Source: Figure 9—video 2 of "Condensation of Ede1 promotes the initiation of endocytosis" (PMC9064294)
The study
The authors examine how Ede1, an early-arriving protein of clathrin-mediated endocytosis in budding yeast (Saccharomyces cerevisiae), behaves in living cells, and which parts of the protein matter for its behaviour and function.

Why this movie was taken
It belongs to experiments with a chimeric protein in which the central region of Ede1 (amino acids 366-900) is placed between GFP and two PH domains of phospholipase C delta 1, which bind the plasma membrane lipid PI(4,5)P2. The chimera (green) is expressed from a plasmid in cells lacking the EDE1 gene; which promoter was used here is not stated. Sla1-mCherry (magenta) marks an endocytic coat protein and is used as a reporter of endocytosis. Single panel, both channels merged, living cell at its equatorial plane, so the cell edge is seen from the side. The printed clock runs from 0 to 182 s, roughly 3 s per distinct image. Scale bar 2 µm.

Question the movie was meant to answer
Where are the chimera and Sla1 seen in the cell, and how does each behave over time relative to the cell edge and to the other?

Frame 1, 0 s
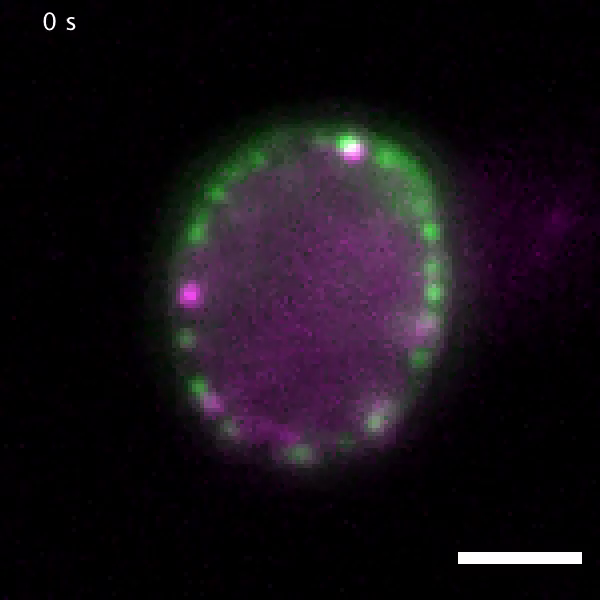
Clathrin-mediated endocytosis in budding yeast begins when early proteins, including Ede1, mark a spot on the plasma membrane. Later coat proteins such as Sla1 join, and actin polymerization then pulls the coated membrane inward against turgor. In other work, Sla1 typically stays at a site for tens of seconds, moves inward briefly and disperses as the coat disassembles. This cell lacks native Ede1. Its replacement keeps only the central region, which contains the coiled coil and prion-like sequence, and the PH domains tether it to PI(4,5)P2. The test is whether that core can cluster at the membrane and support normal site turnover.

At this moment the chimera is already clustered: it forms many separate puncta around the cortex over a fainter membrane rim, whereas PH domains alone would be expected to coat the membrane more evenly. Its interior signal is low, so most of it is probably membrane-bound. Sla1 occupies fewer cortical patches above a diffuse cytoplasmic pool. One bright patch overlaps a chimera punctum, with Sla1 displaced slightly inward; others lie beside chimera, and one on the flank has little. Many chimera puncta lack Sla1, perhaps because they are at an earlier stage or are unproductive. A single frame cannot distinguish these.

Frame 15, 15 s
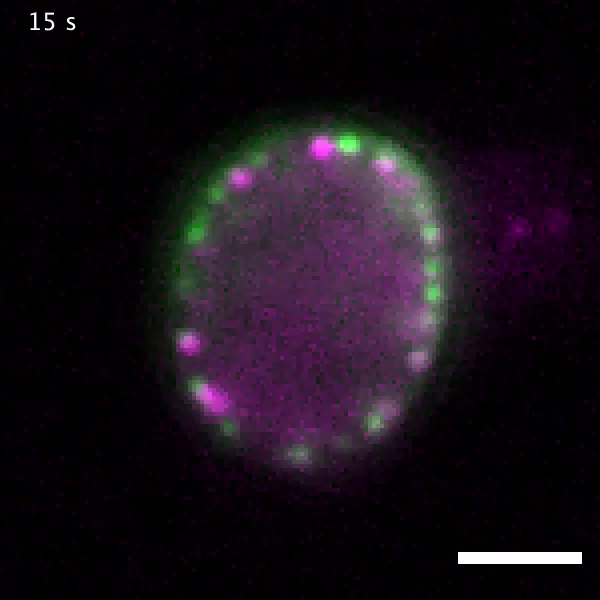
Endocytic coats turn over here while most chimera clusters stay in place. At the cell's upper end, Sla1 shifts slightly inward from its chimera punctum and disperses by about 12-15 s, as expected when a coated membrane internalizes and uncoats. The bright chimera punctum remains at the membrane, and a new Sla1 patch builds right beside it. The flank patch with little chimera also edges inward, fades by 12 s and is gone at 15 s, so strong chimera signal is not needed at a site when its coat leaves.

Several puncta that began with chimera alone, on both flanks, have now gained Sla1. At least some of the Sla1-free clusters were therefore places where a coat could still assemble, not permanently unproductive ones. In other work, native Ede1 leaves a site around the time of internalization. The chimera's persistence probably reflects self-association plus PI(4,5)P2 tethering without the normal release controls, but 15 s is too short to establish this.

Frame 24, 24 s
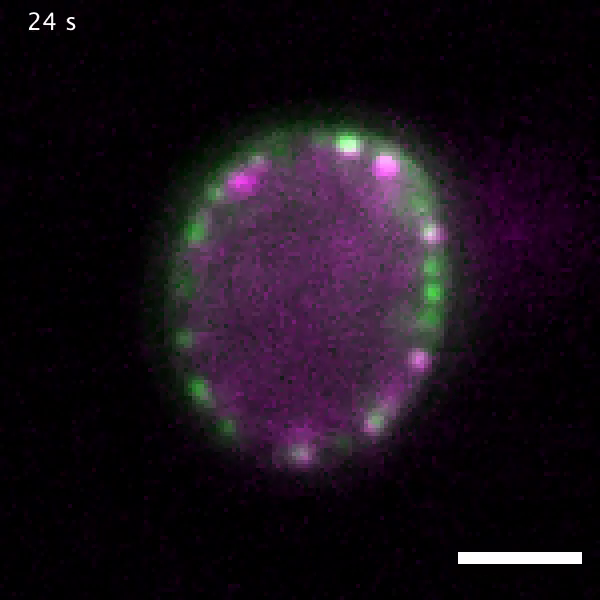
Individual coats complete their cycle while the chimera clusters at or near them remain. On the lower-left flank, two neighbouring Sla1 patches stretch or shift inward and disperse within about 3-9 s. This fits coated membrane being pulled in, probably by actin, and then uncoating. The upper patch sat on a dim chimera punctum; the larger one lay about 0.3-0.4 µm along the cortex from the nearest, brighter punctum. Both puncta stay. The Sla1 patch beside the bright punctum at the upper end also moves slightly inward, fades by 21 s and is gone at 24 s.

That bright punctum now overlaps fresh Sla1, having lost an earlier Sla1 patch by 12-15 s. One persistent cluster may therefore support successive coats, although adjacent sites closer than the optical resolution could look the same.

Elsewhere, a coat on the upper-left flank peaks at about 21 s and is edging inward by 24 s. Sla1 accumulates at chimera puncta on the upper-right shoulder, right flank and lower end, while a right-flank cluster loses Sla1 and keeps its chimera. Coat assembly and departure are thus asynchronous around the cell, and coat departure does not require the chimera to disassemble.

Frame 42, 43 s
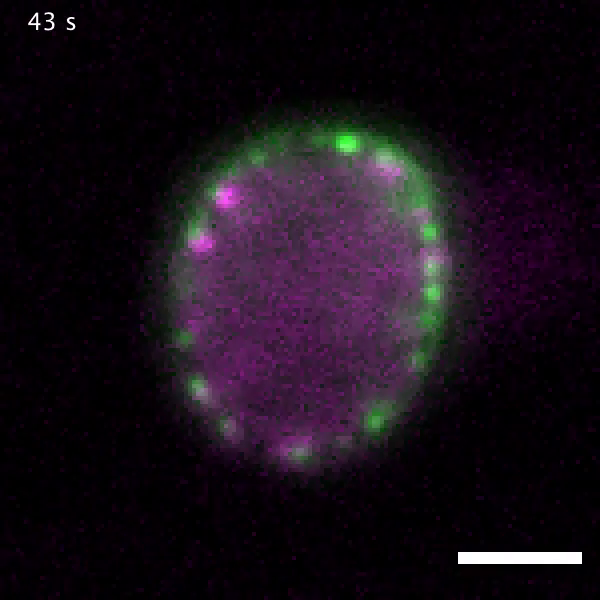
A persistent chimera cluster now appears to be reused by a second coat. At the bright upper-end punctum, Sla1 builds to about 31 s, shifts inward at 34-37 s by roughly 0.15 µm and is gone by 40 s, while the chimera stays at the membrane. This is the second coat seen to leave that punctum.

Reuse is less clear on the lower left, where Sla1 returns weakly by 43 s to the brighter cluster and begins to appear at the dim one below it. The brighter cluster's earlier coat sat about 0.3 µm along the cortex, the dim one had no earlier coat of its own, and the higher flank cluster that lost a coat at about 21-24 s stays bare.

The cycle runs out of phase elsewhere. The upper-left coat that was edging inward at 24 s has gone by about 31 s. On the right flank, the lowest cluster sheds a bright coat between 34 and 40 s, and a higher one loses Sla1 as the punctum next to it gains some. At the lower end, Sla1 peaks near 34-37 s, then edges inward and disperses. On the upper-left flank, two new patches mature, with Sla1 displaced inward from chimera by 43 s, probably as actin pulls the coated membrane in. The chimera's core thus probably acts as a stable platform: coats assemble and leave without dismantling it.

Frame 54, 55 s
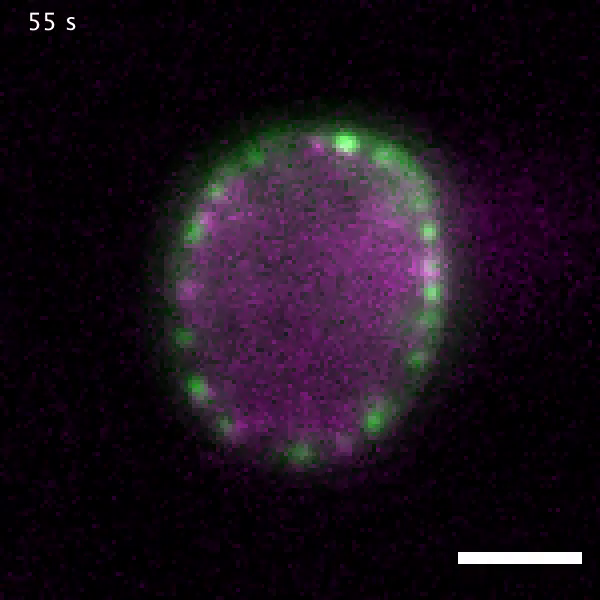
Coats leave quickly while the chimera holds its position. On the upper-left flank, the two mature Sla1 patches leave within about 6 s: by 46 s one is weaker and farther inside the cell and the other has nearly gone, and by 49 s only their chimera puncta remain. This speed fits internalization, probably actin-driven, followed by uncoating. The upper-right shoulder also loses its inward-displaced Sla1 but keeps its chimera.

Two lower-left clusters carry weak coats that build until about 49-52 s, with Sla1 offset mainly along the cortex, and are fading by 55 s. For the dim lower cluster this is the first coat seen. For the brighter one, an earlier coat left roughly 30 s before but sat farther along the membrane, so a neighbouring site is as likely as reuse. At the lower end, Sla1 had not fully dispersed after its earlier peak; it brightens briefly at 49 s and is largely gone by 55 s.

New assembly continues: Sla1 brightens at a right-flank cluster, appears beside the upper-end punctum and may be returning to that punctum itself. A faint mid-left patch has little chimera, so strong clustering is probably not required for coat recruitment.

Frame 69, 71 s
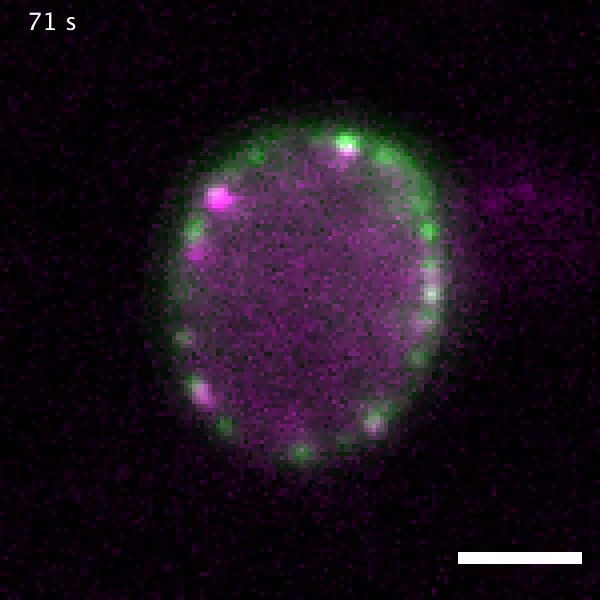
The chimera clusters go on serving as stable membrane sites through further coat cycles. At the upper-end punctum, a third Sla1 coat builds from about 58 to 68 s, and by 71 s it is dimmer and beginning to shift inward, while the chimera stays at the cortex. The upper lower-left cluster, whose weak coat was fading at 55 s, has Sla1 again, slightly offset along the membrane; its dimmer neighbour below remains bare. Recurrence roughly every 30 s at the upper end makes local reuse more likely, though unresolved adjacent sites remain possible.

The mid-left patch with little chimera strengthens from 55 to 62 s, edges inward at 65 s and is gone by 68 s, so a coat can complete its cycle without a strong cluster.

Coat size or stage also varies: one upper-left cluster regains Sla1 and becomes the brightest patch in the cell, extending inward by 71 s, perhaps as internalization begins. On the right flank, one coat fades while neighbouring clusters gain Sla1.

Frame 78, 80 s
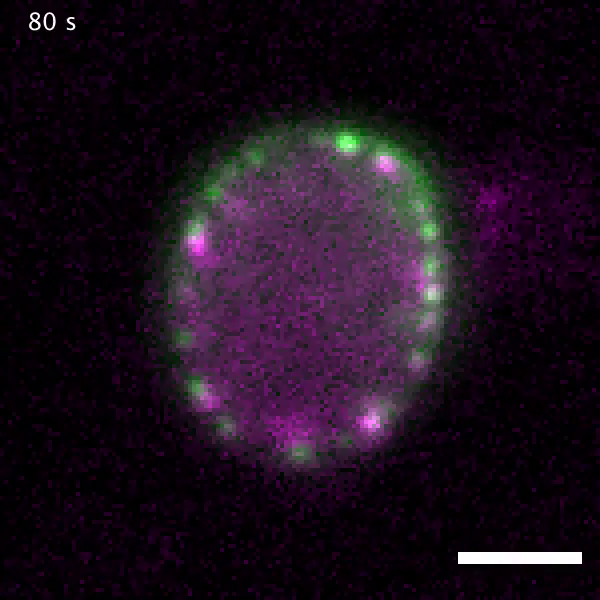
The brightest coat now completes its cycle, so even a large Sla1 patch can leave without taking its chimera cluster along. On the upper-left flank, this patch weakens at 74 s, is smaller and farther inside the cell at 77 s, and by 80 s is only a faint haze beneath a chimera punctum still at the cortex. This supports the earlier guess that internalization was beginning at 71 s, with actin probably pulling the membrane in before uncoating. The upper-end punctum also sheds most of its third coat, with a clear inward shift at 74 s, and remains bright.

Recruitment continues locally rather than in synchrony. The upper-right shoulder cluster, nearly bare at 71 s, carries a strong coat by 80 s. Sla1 also builds at the neighbouring upper-left site and the lower-right cluster, and returns weakly to the bare, dim lower-left cluster, perhaps starting its second coat. Diffuse Sla1 increases inside the lower-end punctum, possibly from out-of-focus patches, so it cannot be read as internalization there.

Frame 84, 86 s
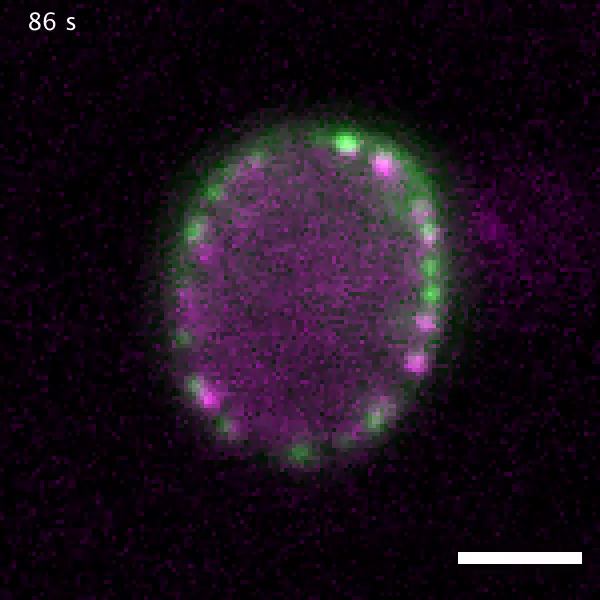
The membrane keeps exchanging coats around chimera clusters that stay put, and two mature coats now finish their cycles. At the lower-right cluster, strong Sla1 at 80 s is weaker and displaced inward at 83 s and gone by 86 s. The upper-left coat follows about one interval later: still bright and inward of its cluster at 83 s, it is only a faint remnant deeper in the cell by 86 s. Both fit internalization, probably actin-driven, then uncoating, and both chimera puncta remain at the cortex.

On the right flank, two clusters shed Sla1 while the two below gain it steadily and another above begins to, so nearby sites run on independent timing. Beside the upper lower-left cluster, Sla1 that had dipped at 77 s strengthens again, now centred about 0.3 µm along the cortex from the chimera, where an early coat also formed; this may be a neighbouring site rather than the cluster itself. The dim cluster below remains only weakly labelled, so a second coat there is unproven. The diffuse Sla1 at the lower end fades without a discrete patch moving inward, consistent with out-of-focus patches.

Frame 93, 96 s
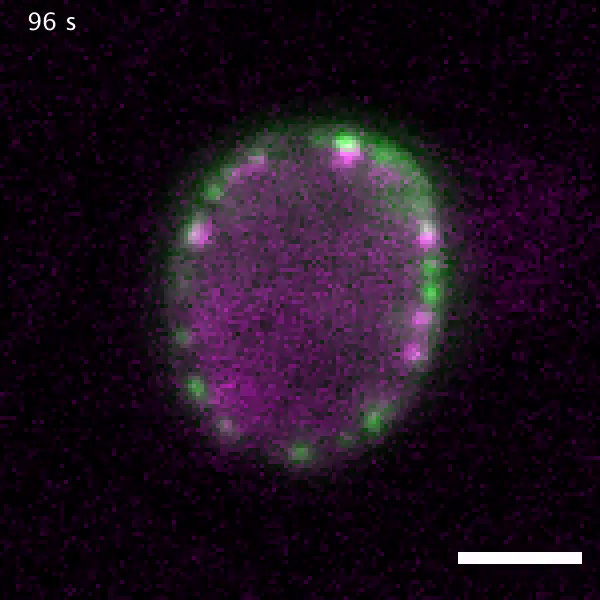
The upper-end cluster is now supporting its fourth coat, the strongest evidence yet for local reuse. Only weakly labelled by Sla1 at 86 s, the cluster gains it sharply by 89 s, and by 96 s the coat sits distinctly inward of a chimera punctum that has not moved. This again fits actin-driven invagination, roughly 25-30 s after the previous coat, and successive coats here coincide along the cortex within about 0.1 µm, though unresolved neighbouring sites cannot be excluded.

Two other coats finish. The upper-right shoulder coat weakens at 89 s, is a faint inward remnant at 93 s and is gone by 96 s. The Sla1 beside the upper lower-left cluster edges inward at 89 s and disperses by 93-96 s. Chimera remains at both sites.

The upper-left flank cluster, whose last remnant disappeared by 89 s, already holds some Sla1 then and a clear coat by 96 s. The new coat lies on the chimera punctum, about 0.15 µm along the cortex from the previous one, so it may be rapid re-engagement or a neighbouring site. On the right flank, the lower two coats peak near 89 s, then dim and edge inward, while an upper cluster gains Sla1 and two between them stay bare.

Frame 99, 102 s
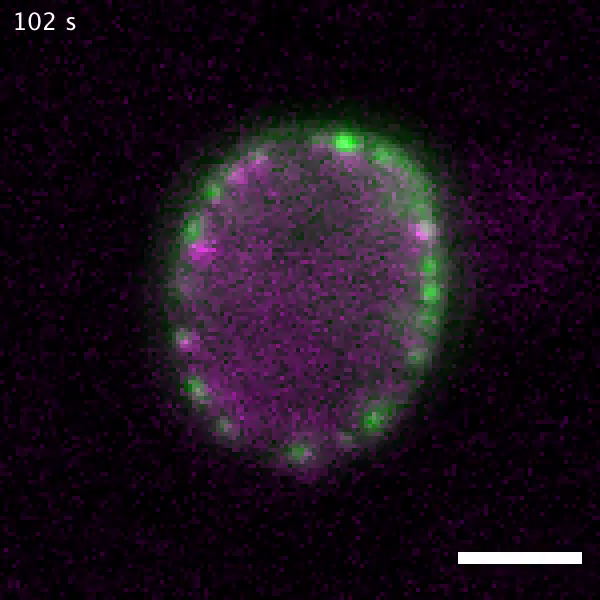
Four coats now approach or complete departure, each leaving its chimera cluster behind. The lower two right-flank coats, bright and slightly inward at 96 s, have almost gone by 99 s. The upper-end coat weakens at 99 s and is only a trace by 102 s. That cluster has now shed four coats and remains bright at the cortex, so its core probably stays assembled while Sla1 is released through normal uncoating.

On the upper-left flank, the recent coat separates from its cluster, inward but also sideways along the cortex, by 102 s. Probably the membrane is being pulled in at an angle, but this comes within about 13 s of its first appearance, short beside a typical Sla1 lifetime of 25-28 s in other work (PMC11451990). Two neighbouring, unresolved sites are therefore a plausible alternative.

The upper right-flank coat dims slightly and edges inward. Meanwhile Sla1 builds at a dim cluster lower on the left flank and strengthens nearer the upper end on that side.

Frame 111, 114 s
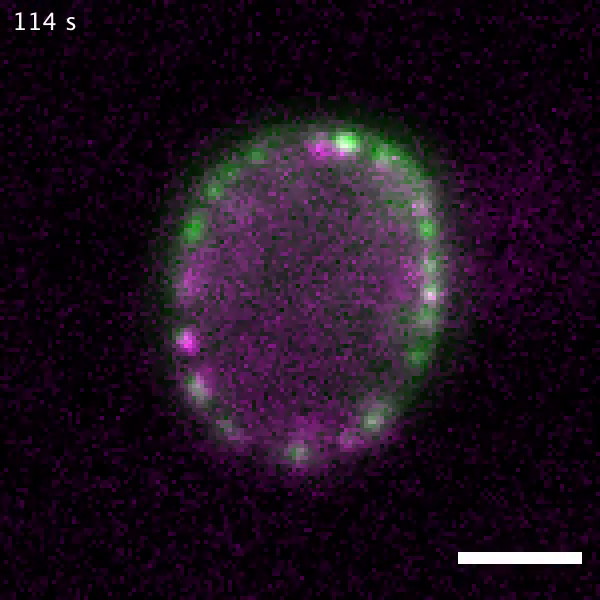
The cortex moves into a new round of assembly as the older coats finish leaving. The upper-left coat that had slipped sideways is essentially gone by 105 s, and the upper right-flank coat, still fading and inward then, is gone by 108 s. The Sla1 patch nearer the upper end on the left spreads inward at 105-108 s and is only a faint haze by 111-114 s, consistent with internalization and uncoating. Chimera puncta remain along the cortex at or near all three sites.

Several clusters that had shed Sla1 regain it: the middle right-flank pair and the lower-right cluster, both bare since about 86 s, and the upper lower-left cluster, bare at 96 s. Recurrence is therefore not special to the upper-end punctum. That punctum is probably gaining a fifth coat, but a separate patch builds right beside it from 102 s, showing directly that a neighbouring site can lie close enough to confuse the count of reuse.

On the lower left flank, Sla1 strengthens steadily over a dim chimera cluster and sits slightly inward by 114 s, so coat size does not simply follow chimera amount.

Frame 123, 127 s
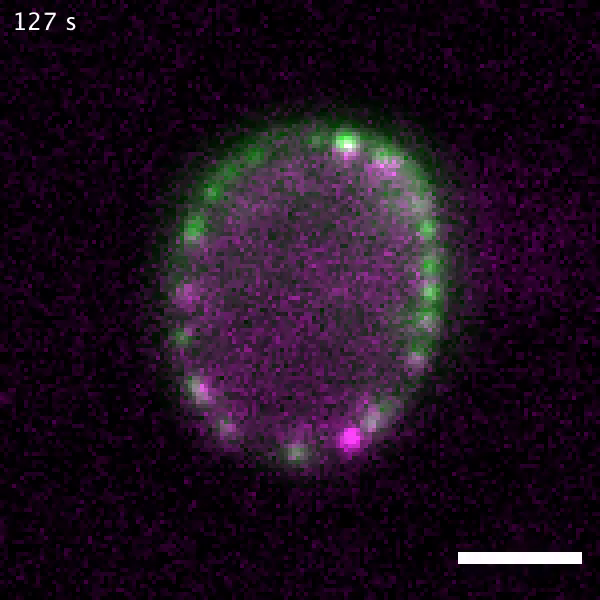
Coat size is now clearly uncoupled from the amount of clustered chimera: the brightest Sla1 patch in the cell builds from 114 to 127 s just beside the lower-right cluster, where there is little chimera of its own. Membrane next to a cluster can therefore carry a large coat, perhaps using early proteins other than the chimera, though recruitment from the adjacent cluster is possible.

Two coats complete their cycles. The lower-left-flank coat edges inward at 117 s, weakens at 120 s and is nearly gone by 124 s, exposing its dim chimera punctum. The coat beside the upper-end punctum fades over the same period, while the punctum keeps its own Sla1, with no resolved inward shift by 127 s. The two are thus separate sites, and a fifth coat on the punctum is better supported.

The middle right-flank clusters mostly lose Sla1 without a clear inward step, while the clusters below them gain it. Sla1 strengthens, displaced inward, at the upper-right shoulder, and at the upper lower-left cluster it peaks at 124 s and begins to fade.

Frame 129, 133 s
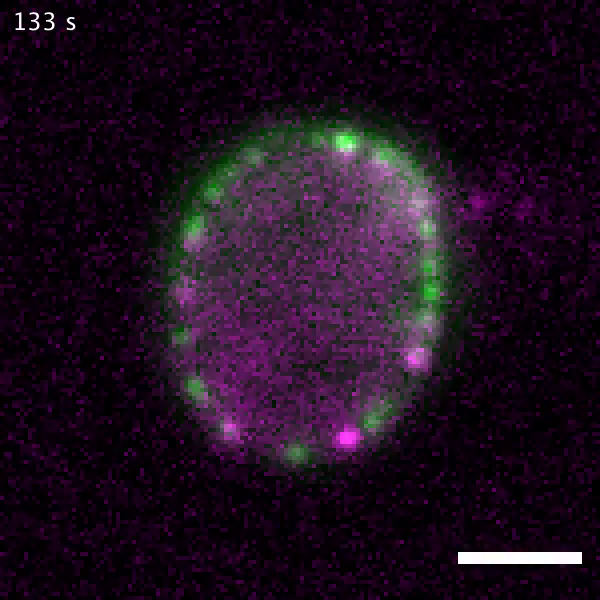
Several sites lose Sla1 within about 6 s while their chimera clusters stay at the cortex, so Sla1 departure remains uncoupled from chimera disassembly. At the upper-right shoulder, Sla1 is still strong and displaced inward at 130 s but much reduced by 133 s, which fits actin-driven internalization followed by uncoating. The upper lower-left coat weakens at 130 s and then disappears. The upper-end punctum dims by roughly a third from 127 to 133 s, without the inward step seen when its earlier coats left, so its probable fifth coat is shrinking but its fate is unclear.

The lower-right cluster loses most of its own Sla1 by 130 s, while the bright coat beside it persists with barely any shift. The two are therefore on independent timing, and the larger coat has not yet clearly internalized.

New coats keep growing. Sla1 strengthens markedly at the lowest right-flank cluster and at the lower of the two lower-left clusters, where recruitment had been too weak to count at 86 s. That cluster can evidently still rebuild a coat, probably on the same persistent platform.

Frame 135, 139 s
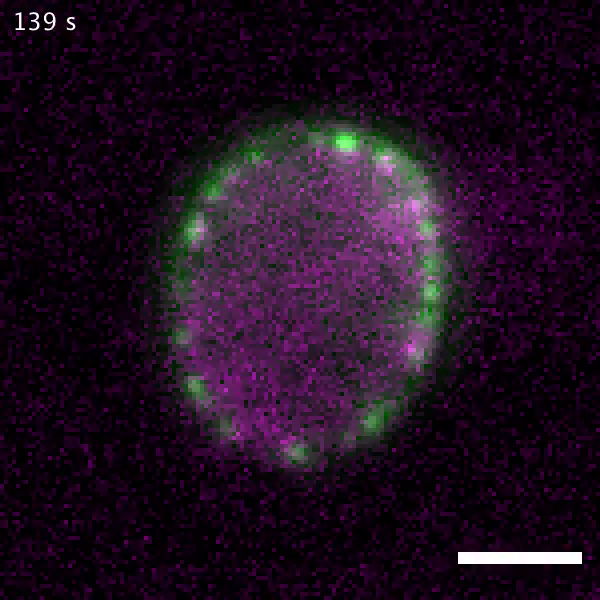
The brightest coat now finishes its cycle, showing that a large Sla1 patch with little chimera of its own can still mature and leave. Beside the lower-right cluster, this coat is strong at 133 s, much weaker and slightly inward at 136 s, and gone by 139 s. The mid-left patch, also poor in chimera, shifts inward at 136 s and then disperses. Both fit internalization, probably actin-driven, then uncoating, so strong clustering is probably not needed for these late steps, although a neighbouring cluster could have helped start the site.

The lower of the two lower-left clusters also sheds its coat, mostly by 136 s, and keeps its dim chimera punctum. Because Sla1 spreads diffusely nearby, its inward movement is harder to follow. The lowest right-flank coat dims but has not left.

Sla1 builds again at the upper-left flank cluster and on the upper-right shoulder, where chimera had persisted after earlier coats left.

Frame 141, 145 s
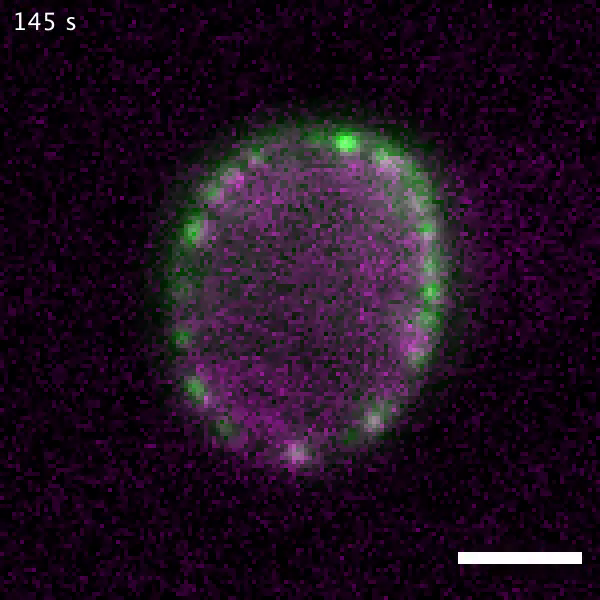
Coats are now rebuilding at bare or nearly bare chimera clusters while older ones leave. The lower-right cluster, without its own Sla1 since about 133 s, begins to regain it at 142 s and carries a clear coat by 145 s, after at least two earlier coats. This supports a persistent core that recruits coat proteins again, though a neighbouring unresolved site remains possible. The lower-end cluster also gains Sla1, and a new patch appears inward of the chimera-lined membrane nearer the upper end on the left.

Meanwhile the lowest right-flank coat dims and spreads inward without fully leaving, and Sla1 fades somewhat at the upper-right shoulder. The upper-left flank cluster loses part of its recent Sla1; the signal is weak enough that this could be fluctuation, an abortive assembly, or a site partly out of focus.

A dim chimera punctum is now exposed beside the lower-right cluster, about where the brightest coat left, so that coat probably had a small cluster of its own.

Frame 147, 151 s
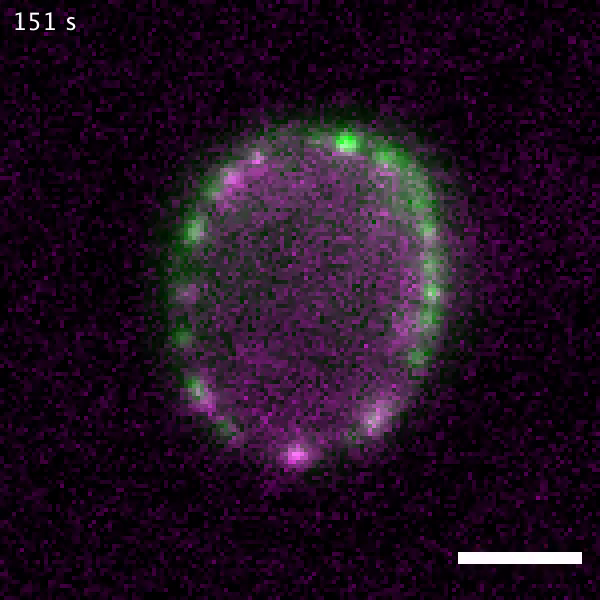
The lower half of the cell is mainly building coats, while the lowest right-flank site finishes a long cycle. There, Sla1 lies inward of its cluster at 145 s, weakens at 148 s and is nearly gone by 151 s, exposing the chimera punctum at the cortex. This fits slow, probably actin-driven internalization and uncoating, although the diffuse inward haze could include a neighbouring site. The upper-right shoulder also loses much of its remaining Sla1 and keeps its chimera.

At the lower end, Sla1 rises sharply by 151 s and now dominates over modest chimera signal, again showing that coat size does not simply follow cluster size. The lower-right coat also strengthens, Sla1 gathers beside the upper lower-left cluster, offset along the cortex, and a little returns to the chimera-poor mid-left site. Two patches grow nearer the upper end on the left.

The upper-left flank cluster brightens in Sla1 at 148 s but is dimmer again by 151 s, so it has not established a lasting coat; weak recruitment or fluctuation would look the same.

